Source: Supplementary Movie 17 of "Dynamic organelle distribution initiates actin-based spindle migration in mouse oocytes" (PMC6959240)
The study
The authors film live mouse oocytes during the first meiotic division and ask how the spindle's position is controlled, testing the actin nucleator formin-2, organelles around the spindle and a mathematical model.

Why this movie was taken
It is one of several tests in which mitochondrial distribution or dynamics is perturbed. The oocyte was injected with mRNA for the myosin Vb tail (a dominant-negative piece of an actin-based motor) fused to ActA, a motif that tethers it to the mitochondrial outer membrane. Single panel, confocal time-lapse: green, mitochondria; magenta, chromosomes, whose position is used to track the spindle; the spindle itself is not labelled. The printed clock runs from 00:00 to 02:00, most likely hours:minutes, so 13 frames about 10 min apart. No scale bar. The file has no descriptive caption; it was identified from file order, text citation and colours.

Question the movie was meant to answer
In an oocyte expressing this construct, how are the mitochondria distributed, and does the position of the chromosomes change over time?

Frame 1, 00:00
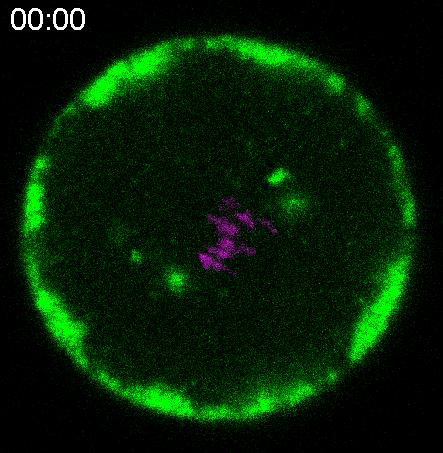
A mouse oocyte in meiosis I must move its spindle from the centre to the cortex so that division yields a large egg and a small polar body. Oocytes lack centriole-based asters that could reach the cortex, so this movement relies on a cytoplasmic actin network nucleated by formin-2 and spire, with myosin activity. In normal oocytes many mitochondria gather around the spindle, so they could help transmit or oppose forces on it. The experiment forces a change in mitochondrial distribution and asks whether the chromosomes, standing in for the spindle, still relocate.

Here the mitochondria have already left most of the cytoplasm. They form thick, uneven patches beneath nearly the whole cortex, and only a few clusters remain inside. The myosin Vb tail on their outer membrane probably couples them to Rab11-positive vesicles, which are known to travel outward along actin using intact motors, but neither vesicles nor actin are labelled.

The chromosomes lie near the cell centre as a loose band of separate clumps, consistent with bivalents in prometaphase or early metaphase I. The remaining mitochondrial clusters flank this band on both sides, possibly near the unseen spindle poles. The spindle therefore appears central, with no mitochondrial shell around it.

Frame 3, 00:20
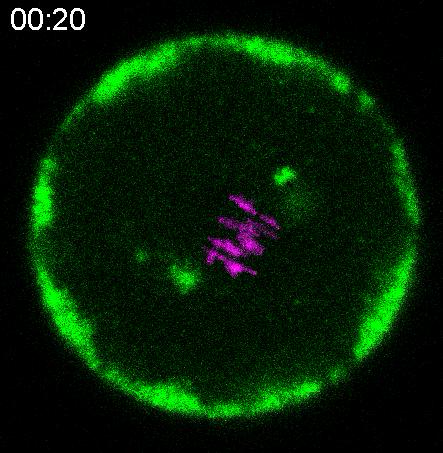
The oocyte has kept its spindle near the centre for 20 minutes, while its bivalents seem to come under more organised tension. The loose clumps now appear as slender rods lying nearly parallel, as expected when homologous kinetochores are pulled toward opposite poles while chiasmata still hold the homologues together. This suggests biorientation is progressing; a change in spindle tilt or focus could also reveal the rods more clearly. The homologues have not separated into two sets, so anaphase is not evident.

The rods suggest a spindle axis roughly perpendicular to the line joining the inner mitochondrial clusters, so my earlier placement of those clusters near the poles now looks unlikely; they probably lie beside the spindle.

The cortical mitochondrial patches keep their arrangement, consistent with stable retention there. The chromosomes move little beyond the drift of the whole cell, so directed migration is not yet apparent, but 20 minutes is too short to call it blocked.

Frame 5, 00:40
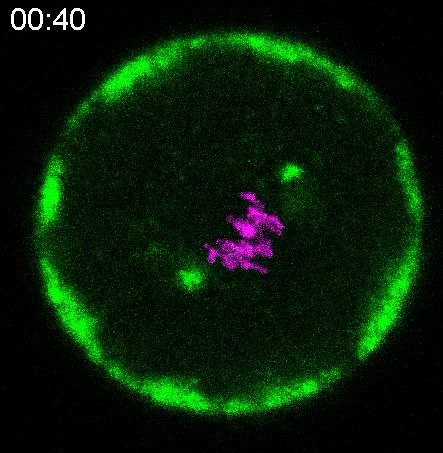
The oocyte still holds its spindle near the centre. The chromosomes, the two larger inner mitochondrial clusters and the cortical patches all shift slightly together, so the whole cell has drifted and the chromosomes are no nearer the cortex.

The bivalents remain one irregular band but look shorter and more crowded, and fewer lie parallel. This weakens my earlier reading of steadily increasing tension: bivalents probably shift and tilt as kinetochore attachments are adjusted, though a change in focal plane could look the same. The slight gap within the band splits it along its length rather than separating homologues toward opposite poles, so it is not evidence of anaphase.

The mitochondria stay enriched beneath the cortex without rebuilding a shell around the spindle, which suggests durable retention there. The two larger inner clusters persist, perhaps because they escaped outward transport, while a small, faint one dims and may have dispersed or left the optical section. Forty minutes without directed migration is suggestive, but the oocyte may simply not have reached that stage.

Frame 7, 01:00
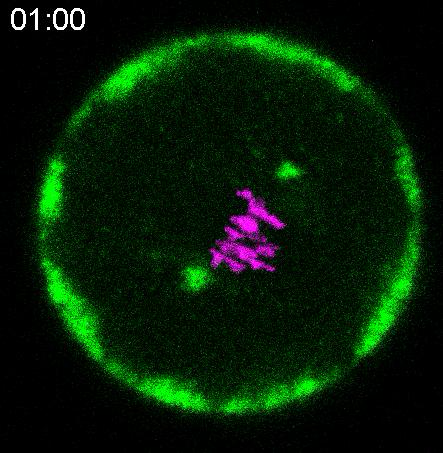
The oocyte is reorganising its bivalents within a spindle that still stays central. Rods lying nearly parallel reappear, first at the end of the band nearer the upper mitochondrial cluster and then along the rest by one hour, while the gap in the band becomes less distinct. Renewed stretching between homologous kinetochores as attachments are corrected would explain this, so the crowding at 00:40 looks like a temporary rearrangement or tilt rather than lasting loss of tension. The rods again point across the line joining the inner clusters, which supports those clusters lying beside the spindle. No anaphase separation is visible.

The chromosomes come no closer to the cortex, so what moves is bivalents within the spindle, not the spindle through the cytoplasm. The cortical mitochondria keep the same patches and gaps, suggesting anchoring or crowding that allows little mixing. Normal migration can take hours, and without a control or known stage, an hour of stillness cannot separate failure from delay.

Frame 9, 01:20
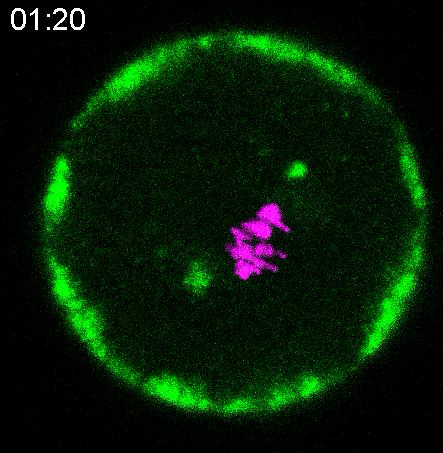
The oocyte may be starting to shift its spindle slightly off centre. Over these 20 minutes the bivalents move a little farther than the whole-cell drift accounts for, stepwise and toward the nearer cortex, and they pull away from the lower inner mitochondrial cluster. The displacement is only about 2 percent of the cell's diameter, no larger than the chromosomes' apparent wander in the first half hour. Part of it comes from the band tightening, mainly on the side facing that cluster, so bivalent congression or spindle tilt could mimic movement of the spindle itself. The rods still point roughly toward the cortex on that side, an orientation compatible with migration along the spindle axis.

The bivalents are more compact but stay in one band, with no sign of anaphase.

The lower inner cluster turns dimmer and more diffuse, through loosening or loss from the optical section, while the cortical patches keep their places. If the shift continues, the spindle can move without a dense mitochondrial shell; for now, it remains far from the cortex.

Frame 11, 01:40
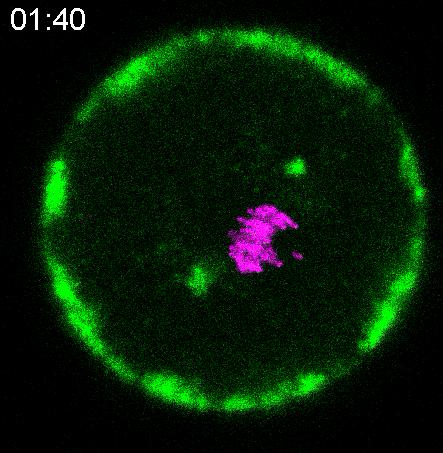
The oocyte carries its spindle hardly any farther toward the cortex; the slight off-centre shift seen by 01:20 has nearly stalled. Allowing for cell drift, the chromosomes advance by less than 1 percent of the cell's diameter in 20 minutes, so that shift now looks more like bivalent rearrangement, spindle tilt or a brief displacement than the start of sustained migration.

Within the spindle the bivalents still move. They crowd into a denser band whose face toward the nearer cortex becomes concave, while one projecting rod fades and a small chromosome fragment appears beyond it, toward the presumed pole. This is probably the end of a stretched or poorly aligned bivalent whose connection lies out of the optical section; early homologue separation is possible, but two segregating sets are not visible.

The cortical mitochondria keep their patches. The lower inner cluster stays dimmer and looser than at one hour, but it fades no further and regains a little signal, which argues against steady dispersal; it probably changed shape or focus.

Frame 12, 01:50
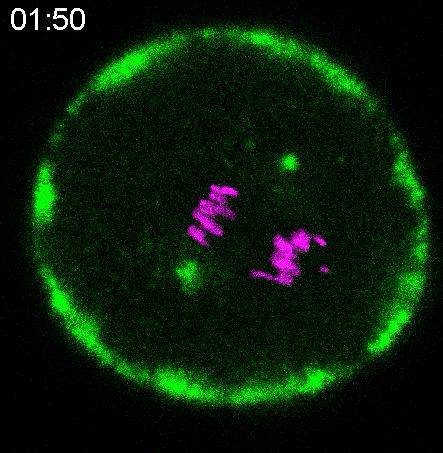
The oocyte has entered anaphase I with its spindle still near the centre. Within ten minutes, the single band of bivalents has become two sets about a fifth of a cell diameter apart. Separase has probably cut arm cohesin, freeing the homologues for the spindle to pull apart. They separate along the axis the rods predicted, roughly perpendicular to the line joining the inner mitochondrial clusters, which confirms that those clusters lie beside the spindle. One chromosome trails from the set nearer the cortex.

The small fragment from 01:40 travels ahead of that set, so it was probably a poleward chromosome or the start of separation rather than the end of a stretched bivalent.

The cortex responds in the same interval: the oocyte, round until now, becomes about 6 percent longer than wide along the spindle axis and bulges mostly beyond the nearer set. No cleavage furrow is visible.

The midpoint between the sets has not advanced toward the cortex, and even the nearer set remains well inside. Mere immaturity no longer explains the stillness: division began before relocation. Later movement is possible, since mouse oocytes normally move the spindle again after anaphase onset, which can make up for failed earlier migration (PMC6168559). The mitochondria stay cortical, so segregation starts without a dense shell around the spindle.

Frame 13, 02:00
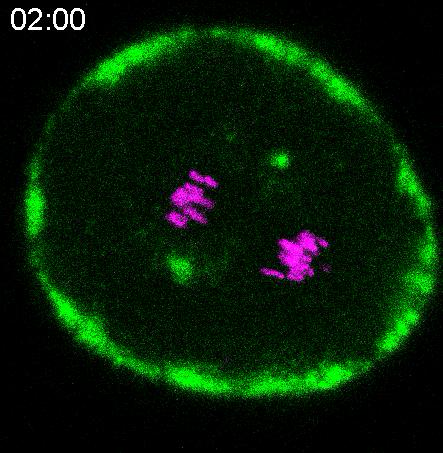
The oocyte continues anaphase I from a central spindle. The homologue sets move from about a fifth to nearly a third of a cell diameter apart, through shortening kinetochore fibres, spindle elongation or both; without labelled poles these cannot be separated. Most of the movement comes from the set farther from the cortex that the spindle had approached. The other set, still with a lagging chromosome, advances slightly but comes no closer to its cortex, because the cortex bulges outward ahead of it. The midpoint slips back toward the cell centre, so the spindle is not migrating late.

The oocyte lengthens further along the spindle axis, to about 14 percent longer than wide, and becomes egg-shaped. Its narrower end lies beyond the nearer set, with flattened cortex on both flanks of that set rather than squarely at the spindle equator. Anaphase signals probably reshape the contractile cortex, but no furrow has ingressed, so the eventual size of the daughters is unknown.

The mitochondria stay cortical, although their patches deform faster than before as the cortex changes shape. Over two hours, this cell kept its mitochondria displaced and entered anaphase without relocating its chromosomes. That fits impaired positioning, but mislocalised mitochondria, depleted Rab11 vesicles or disturbed actin could each explain it.

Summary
A mouse oocyte normally moves its meiosis I spindle to the cortex through cytoplasmic actin, so that division yields a large egg and a small polar body. Here the myosin Vb tail on the mitochondrial outer membrane probably links mitochondria to outward-moving Rab11 vesicles. Mitochondria are already in patches beneath the cortex at 00:00 and stay there, leaving a few inner clusters and no dense shell around the chromosomes.

From 00:00 to 01:40 the bivalents rearrange near the cell centre, from loose clumps to parallel rods to a dense band, as expected while kinetochore attachments are adjusted. Relative to the cell, the chromosomes shift by only about 4 percent of its diameter, mostly by 01:20, and then nearly stall. Anaphase I is evident by 01:50, when the oocyte also begins to elongate. By 02:00 the homologue sets lie nearly a third of a cell diameter apart, with their midpoint slipping back toward the cell centre. The oocyte is then about 14 percent longer than wide and egg-shaped, but no furrow has ingressed when the movie ends.

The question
The movie answers both parts clearly for this cell and optical section. Mitochondria are strongly enriched in uneven cortical patches throughout (00:00, 00:40, 01:20, 02:00), with small clusters remaining beside the presumed spindle. The chromosomes make a slight off-centre shift, about half of it by 00:30, when their signal is also brightening, and most of the rest between 01:00 and 01:20. They hold it at 01:40, then separate at anaphase (01:50, 02:00). Separation moves each set, but chromosomes do not relocate to the cortex.

The movie only partly addresses why. Without a control, earlier footage or labelled actin, vesicles and spindle, mitochondrial position cannot be distinguished from Rab11-vesicle depletion or altered actin; the myosin Vb tail domain also binds the actin nucleator Spire (PMC5021521). Movement after 02:00 is also unknown, and migration after anaphase onset can compensate for failed earlier migration in mouse oocytes (PMC6168559).

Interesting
1. The oocyte elongates along the division axis from 01:50 and bulges mainly beyond the nearer homologue set, with flattened cortex on both flanks of that set at 02:00. A nearly central spindle may already signal unevenly to a distant cortex. The shape change is clear, its cause and the coming division plane uncertain; in otherwise unperturbed mouse oocytes, central anaphase spindles furrow the cell from two sides almost at once (PMC6168559). Filming through cytokinesis with RhoA-activity and myosin II reporters, then displacing the spindle, would test this.

2. One chromosome trails its set at 02:00, after another piece moved ahead at 01:40. Attachment errors or poor local ATP supply could cause uneven segregation, but normal asynchrony is possible. Confidence is moderate for the lag and low for its cause. Kinetochore tracking in three dimensions, chromosome counts and ATP sensors, compared with controls, would help.

3. Two inner mitochondrial clusters persist beside the spindle while cortical patches barely mix until anaphase, when they deform with the cortex. The clusters may carry little construct or be held locally, whereas the patches may be anchored. Persistence is fairly certain, mechanism speculative. Tagging the construct, imaging Rab11 and actin, and photoactivating mitochondria would distinguish these.

